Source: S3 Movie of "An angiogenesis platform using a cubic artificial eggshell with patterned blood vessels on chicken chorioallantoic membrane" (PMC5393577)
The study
The authors move chick embryos on day 3 of incubation into a transparent cubic artificial eggshell. One side wall is a three-layer silicone (PDMS) membrane: an inner layer with a small hole, a middle layer with a hollow straight channel joined to an air chamber, and an outer layer. They test how this wall affects the vessels of the chorioallantoic membrane (CAM), the embryo's respiratory membrane.

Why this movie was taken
It is a closer look at the CAM at the straight channel of the patterned wall in a living egg. It was taken with a digital microscope (Leica Z16APO). No fluorescent marker or dye on the blood is described, so colours should be natural; white ink may have been added to the PDMS to show vessel borders. Channel width, embryo age, scale, frame interval and playback speed are not stated. The file opens with a title card and ends with a lab logo; these are not data.

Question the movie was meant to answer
Is there any movement of blood in vessels at the channel, and if so, where and in which direction?

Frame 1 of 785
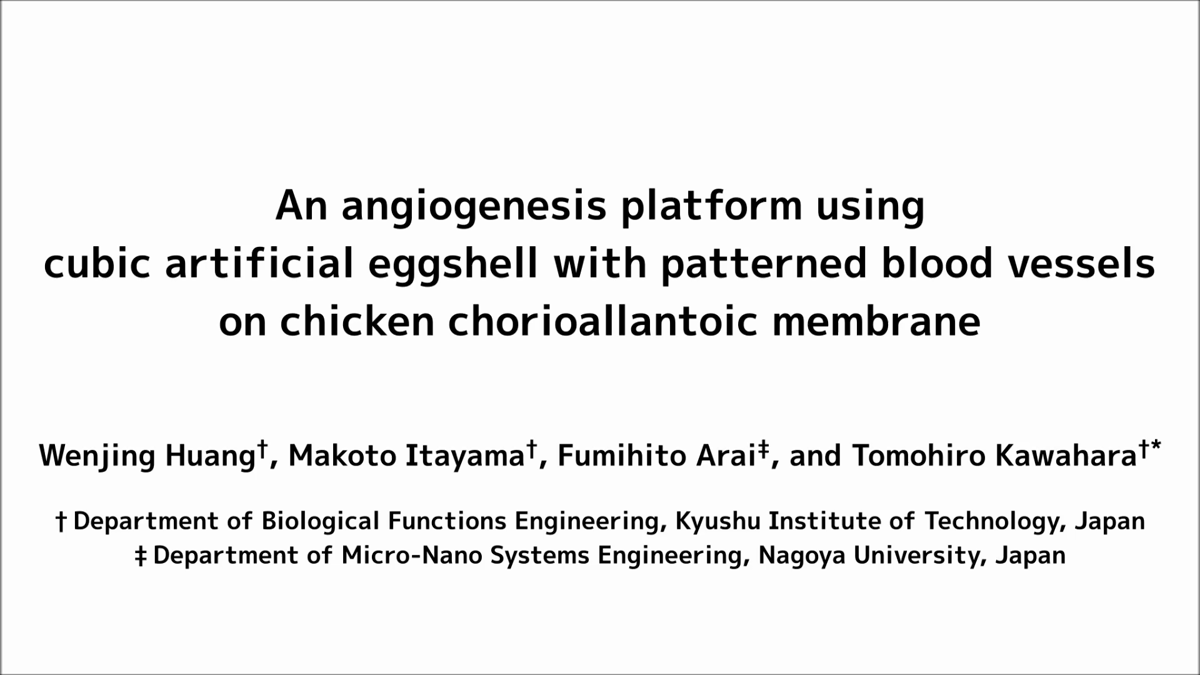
The chorioallantoic membrane (CAM) is the chick embryo's lung before hatching, formed when the mesoderm of the allantois fuses with that of the chorion. In a normal egg, the embryonic heart pumps oxygen-poor blood through the allantoic arteries into a dense capillary plexus beneath the chorionic epithelium, where haemoglobin in nucleated red cells takes up oxygen diffusing through the porous shell; the allantoic vein returns it to the embryo. The plexus grows by sprouting and by splitting of existing vessels, and flow then helps decide which branches enlarge and which regress.

Here the CAM meets a PDMS wall instead of shell. Silicone passes oxygen readily, so the hollow channel and its air chamber probably give the tissue a local oxygen supply, while the wall's shape may also constrain where vessels lie. The movie asks whether vessels at the channel carry moving blood, and which way. Red cells, absorbing light through haemoglobin, should be the natural tracer, since moving cells would show that a vessel is open and connected to the heart.

This frame is only the title card, with no tissue in view, so perfusion, vessel layout and the embryo's condition all remain unknown.

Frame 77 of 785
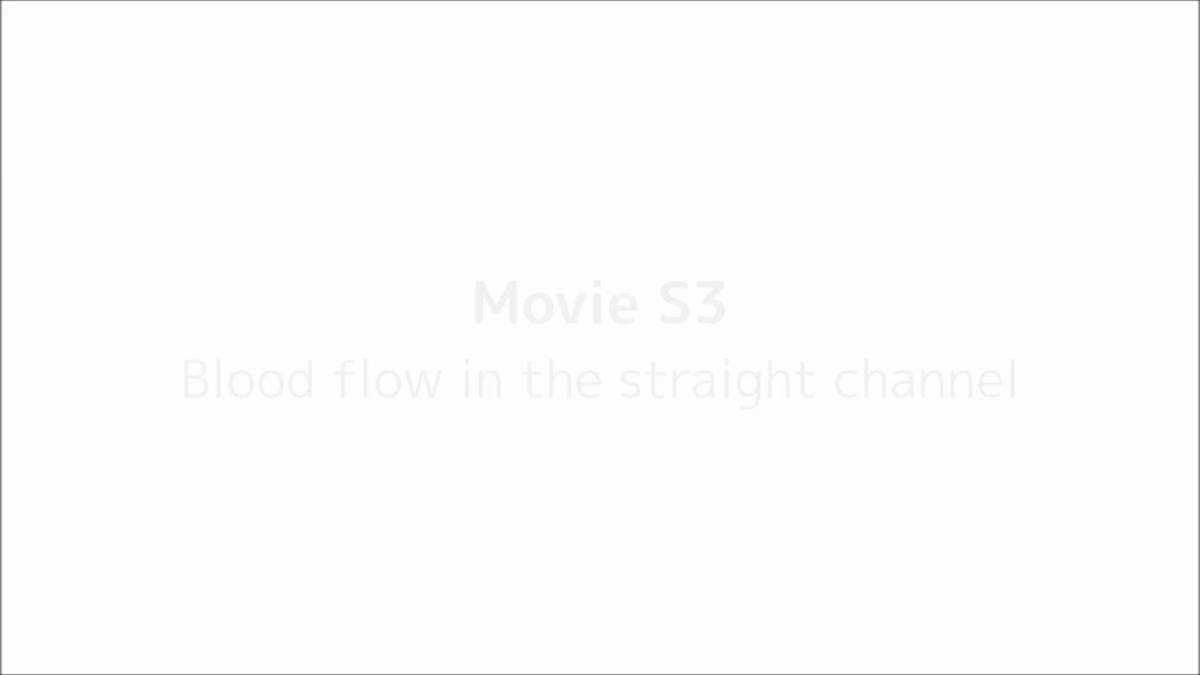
The CAM has not yet come into view, so this interval says nothing about how its vessels or blood behave. The title card has given way to a second, faint card reading "Blood flow in the straight channel", which is the authors' claim and not yet evidence.

To support that claim, the coming frames would need to show red cells, or the gaps of plasma between them, shifting steadily along a vessel at the channel. A vessel that is merely full of blood would not be enough, because stalled or clotted blood also absorbs light through its haemoglobin. Rhythmic surges would point to the embryo's heart as the driver, whereas the whole tissue rocking together would more probably reflect the embryo or its membranes moving. Direction alone would not separate artery from vein; that also needs the branching pattern, since arteries divide along the flow and veins merge.

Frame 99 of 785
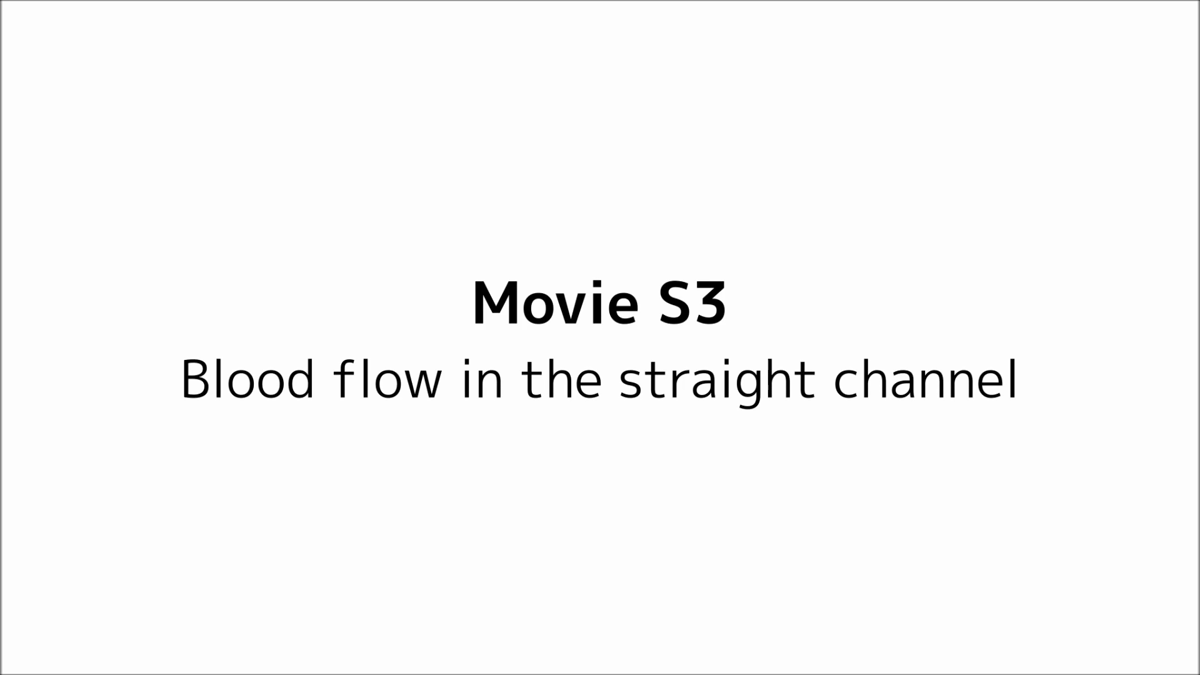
The CAM is still out of view: only the caption "Blood flow in the straight channel" has faded in to full strength, so this interval adds nothing about whether its vessels are open, perfused or pulsing. The caption's wording also leaves a biological point open. Blood "in" the channel most likely means blood inside CAM vessels that lie along or within the channel, enclosed by endothelium, but blood leaking from a torn vessel could also fill a hollow space. In the first case, red cells should stay within smooth-edged, branching paths that continue into the surrounding membrane; in the second, they would probably pool or spread without vessel borders and soon stop moving. The first tissue frames should therefore be read for vessel walls and their connections as well as for motion.

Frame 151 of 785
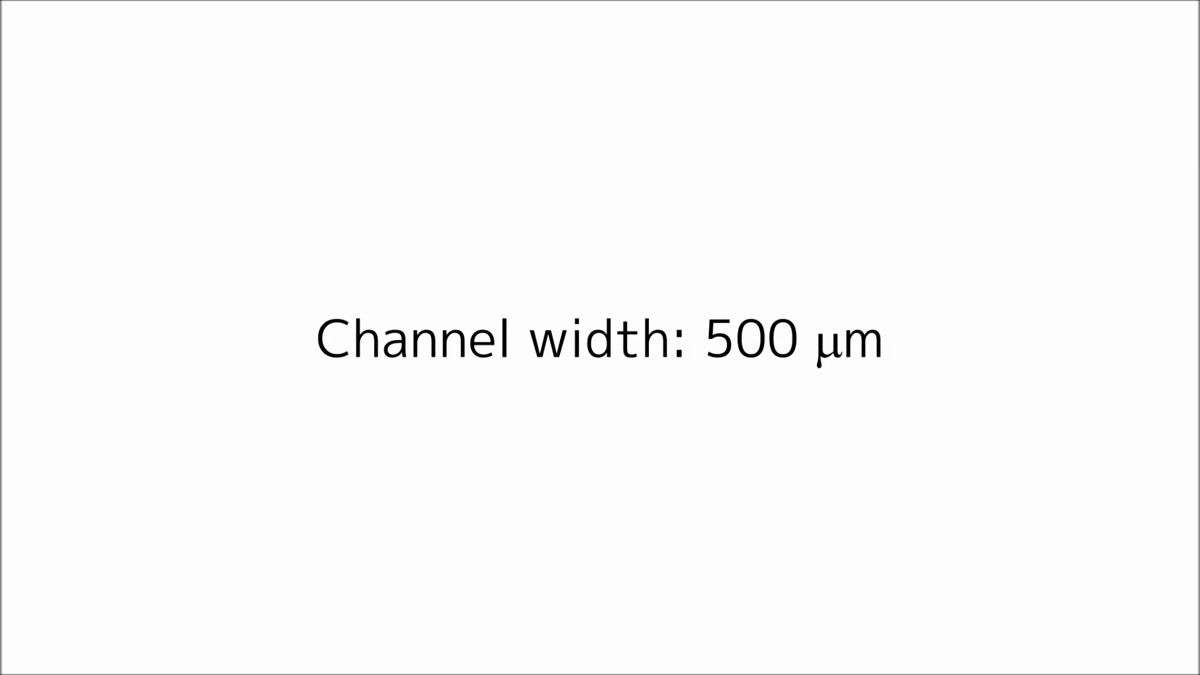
The CAM is still hidden, so its flow remains untested, but a new card gives the channel width as 500 µm, which supplies the biological scale missing until now. Chick red cells are known to be roughly 10 µm across and CAM capillaries are about one cell wide, so a channel this wide could hold one large allantoic branch, several small arteries and veins side by side, or a sheet of capillary plexus dozens of vessels across. Each would look different: a large vessel would probably show streaming blood with cells too crowded to follow singly, whereas narrow vessels could show separate cells and plasma gaps.

The width also means that the channel is far too broad to force vessels into single file. If vessels do align with it, local oxygen, contact with the walls or flow-driven remodelling are likelier causes than tight squeezing, though this is a guess until tissue appears.

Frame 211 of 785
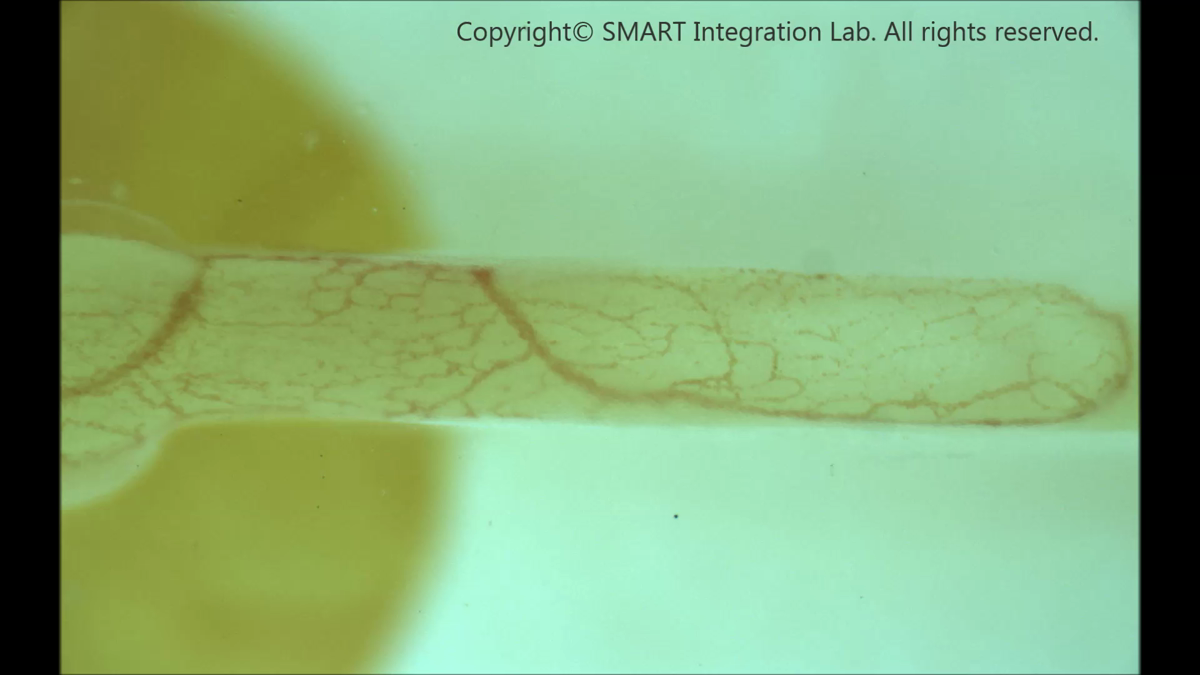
The CAM has grown a branched vascular bed inside the channel, with haemoglobin-bearing blood held in narrow, connected paths rather than pooled. This favours blood inside vessels over a leak. Taking the channel as 500 µm wide, the slanting trunk is about 45 µm across, the trunk near the wide opening about 70 µm, and the finer vessels about 15–20 µm. The bed is therefore a hierarchy, not one of the single alternatives I listed earlier.

The slanting trunk crosses the channel, then follows the side wall toward a rounded end, where vessels curve around the rim. The channel's side wall carries on past this end, so it is probably the leading edge of the CAM itself, advancing through the hollow, and not the end of the channel. The wall probably guides where the membrane and its vessels lie, although tissue bending at the edge could also make vessels look concentrated there. Many fine vessels look beaded, perhaps because clusters of red cells alternate with plasma. Perfusion and direction cannot be judged from this first tissue view.

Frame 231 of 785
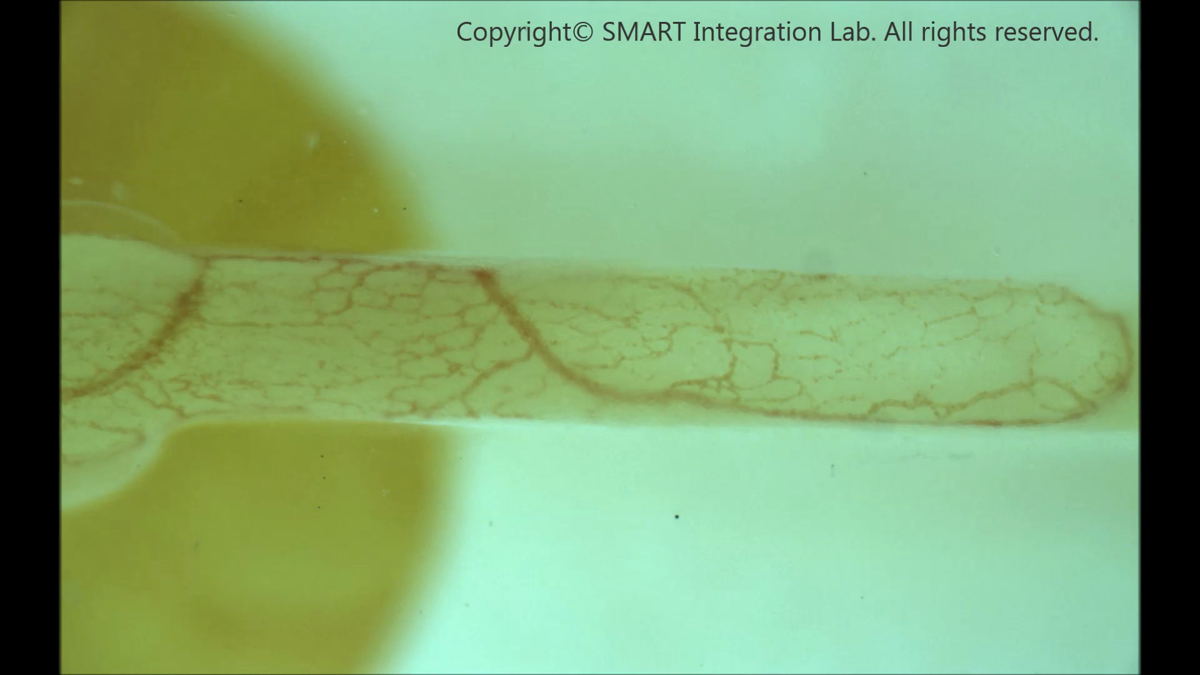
Blood is flowing through the CAM in the channel, while the vascular bed keeps its layout. Along the vessel that follows the side wall, small darker clumps, probably groups of red cells, travel away from the tissue's rounded front, turn into the slanting trunk and cross toward the opposite wall, at about 5–8 µm per frame. The finer vessel running beside it carries blood the same way before joining it, so the slanting trunk collects branches along its flow. That is the pattern of a draining vessel, probably a vein. Playback speed is unstated, so this is not a true velocity.

The trunk nearest the wide opening behaves differently: its texture flickers and its edges look comb-like, but its flow is harder to follow under the fine vessels that overlie it. In other CAM, veins lie above arteries, and the ends of arterioles carry regularly spaced side twigs that give a sawtooth outline (PMC6303259), so this trunk may be an arteriole.

The beaded look of the fine vessels fits red-cell clumps alternating with plasma, as I suggested at first.

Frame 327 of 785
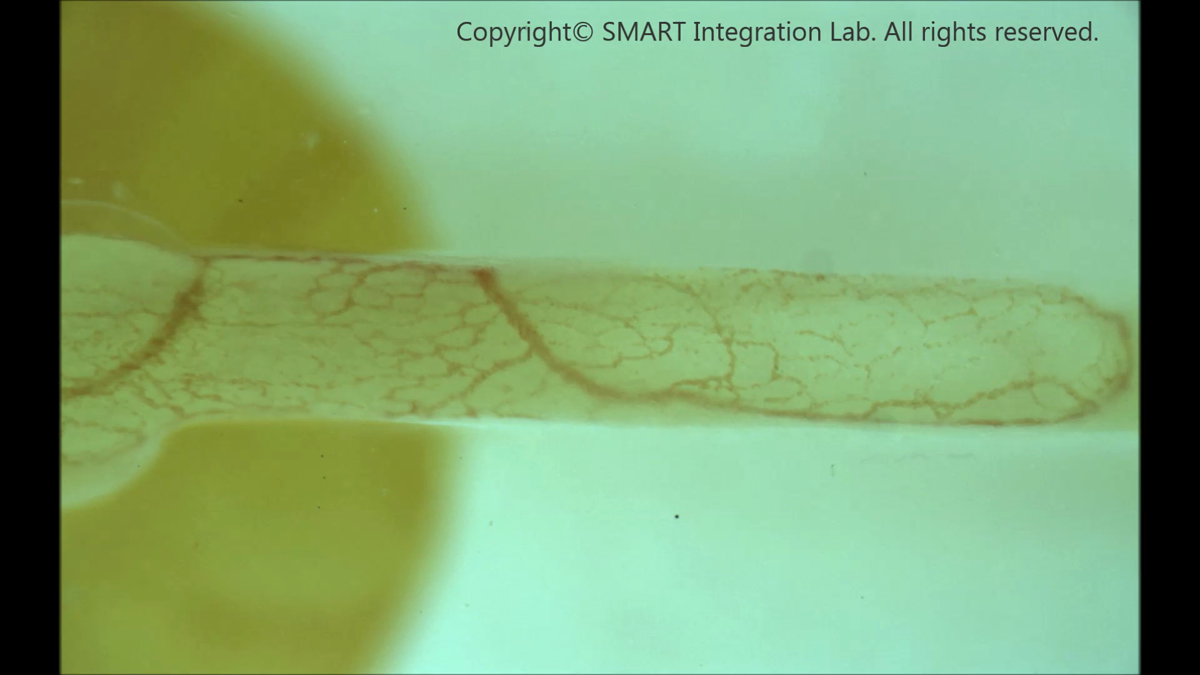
The CAM keeps its circulation running through a fixed set of paths: no vessel opens, empties or visibly changes calibre, and blood streams on from the tissue's rounded front along the side wall and up the slanting trunk. The membrane stays put, so these are moving cells and not tissue being rocked. The slanting trunk's even darkness hid this flow, because crowded red cells leave only faint clumps to follow. It ends at the opposite wall in a dark spot, where the blood probably turns out of view.

The trunk near the wide opening also carries moving texture, more weakly, running from that same wall toward the opening. Near its start, fine vessels carry blood away from it on both sides; one leads toward the slanting trunk at about 15 µm per frame, the fastest clear flow in the bed. Vessels that leave along the flow point to a supplying arteriole. Other fine vessels nearer the opposite wall run toward the opening and overlie this trunk, so whether they join it is unclear and its role remains a guess.

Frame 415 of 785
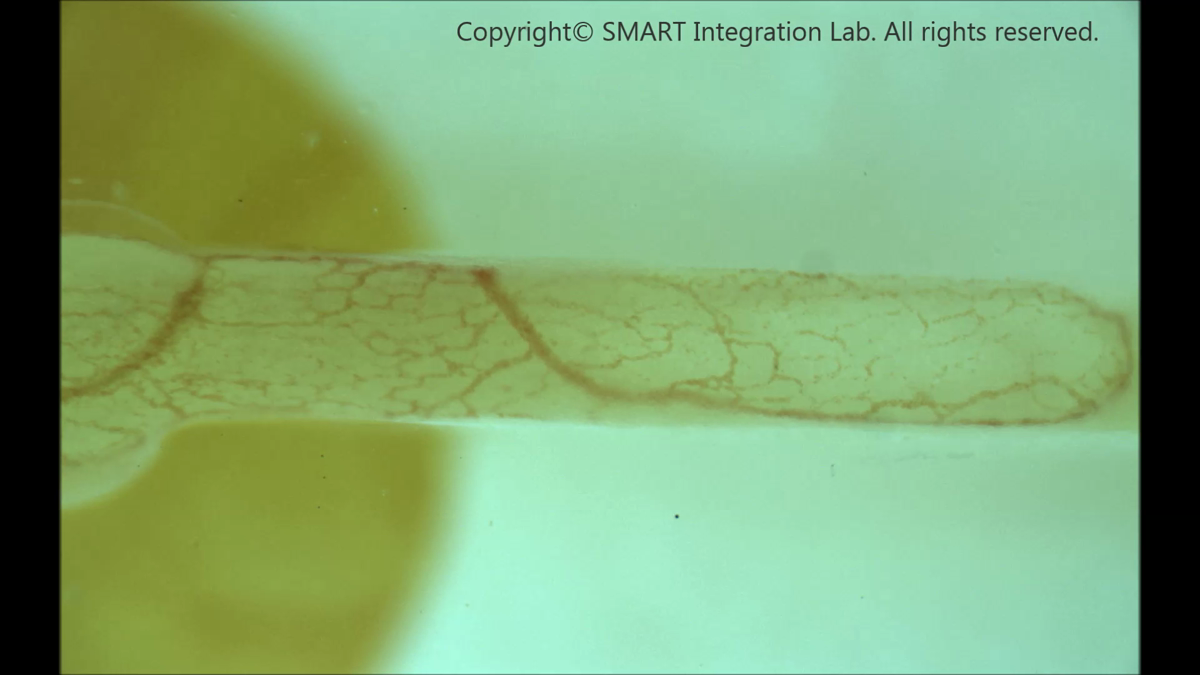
The CAM's fine vessels carry separate clumps of red cells, with plasma between them, in steady directions along their paths. This explains why thin vessels look dotted in any one moment yet trace an unbroken network over time. Typical movement is about 2 µm per frame, against about 7 µm in the slanting trunk, as expected when flow divides among many narrow paths.

The directions form a pattern. Fine vessels on both sides of the slanting trunk bring blood toward it, including a short oblique branch that joins it midway. Between the trunks, those nearer the wide opening and the wall opposite the slanting trunk's end run toward the opening instead, so part of the bed drains by a second route. Beyond the slanting trunk, most vessels carry blood back from the rounded front. Such a mesh would spread red cells thinly across the tissue, which would suit oxygen uptake from the channel, though oxygen itself is not measured. What supplies the front cannot be identified.

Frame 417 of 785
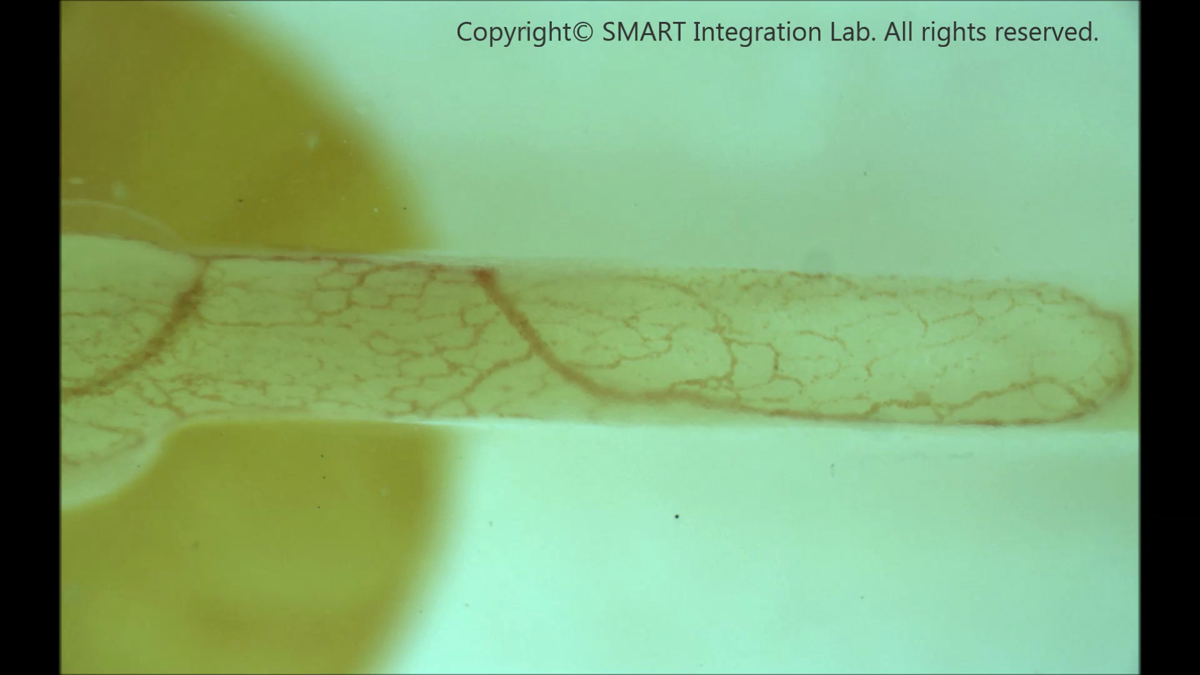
The CAM's circulation continues unchanged over these two frames. Blood in the slanting trunk moves on toward its outlet by about 25 µm, and the wall vessel and the finer vessel beside it carry their clumps the same way by about half that distance. The fine vessels keep their paths, junctions and widths.

The whole picture brightens slightly at the same moment, including the non-living wall, so this is a change in lighting and not blood arriving. The trunk near the wide opening changes in texture, in part because fine vessels with their own moving clumps cross over it; its flow cannot be measured from a single step.

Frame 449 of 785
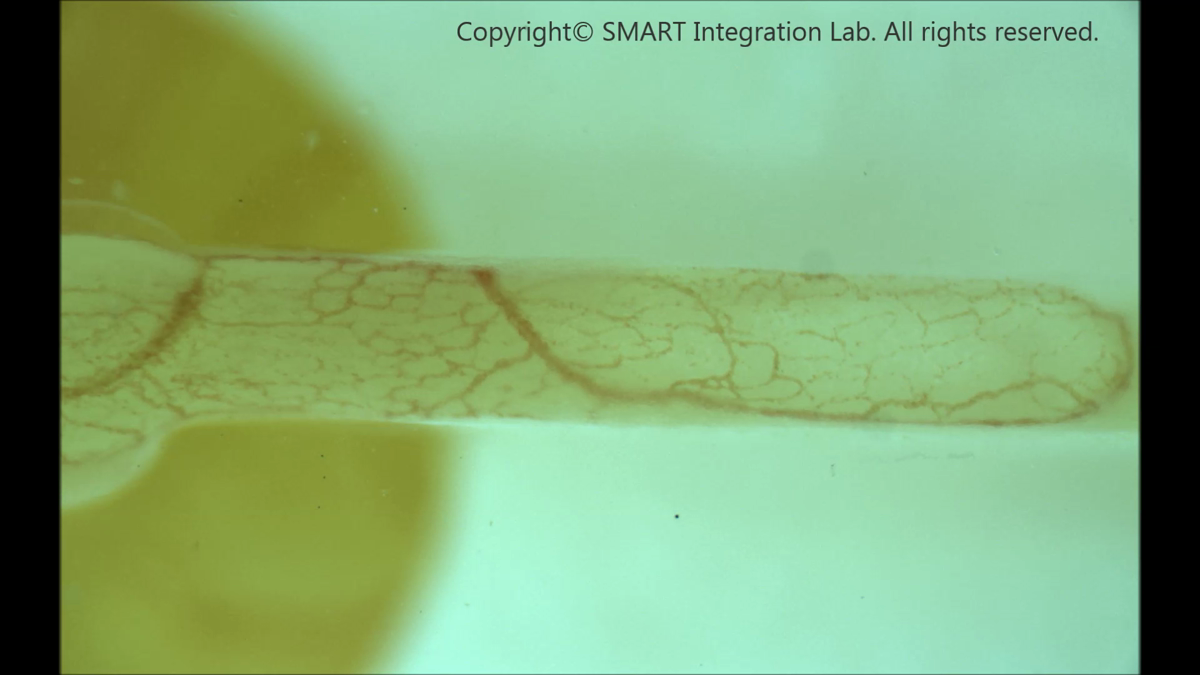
The CAM ends this view still perfused, with blood following the same routes: away from the rounded front along the side wall, into the slanting trunk and across to the opposite wall. No vessel opens, empties or changes calibre, so inflow and outflow stay balanced over this short time. In the fast fine vessel that leaves the trunk near the opening, the clumps become too faint to follow toward the end, so a change of speed there cannot be judged.

If the clip plays in real time at about 30 frames a second, the slanting trunk's blood would move at roughly 0.2 mm per second; this is only a guess, but similar to the scale of flow mapped near a growing CAM arteriole (PMC6303259). No heartbeat rhythm can be read, because the motion advances in the same alternating short and long steps in every vessel tested, which probably comes from how the video was prepared. Steady calibre adds no evidence of a pulse.

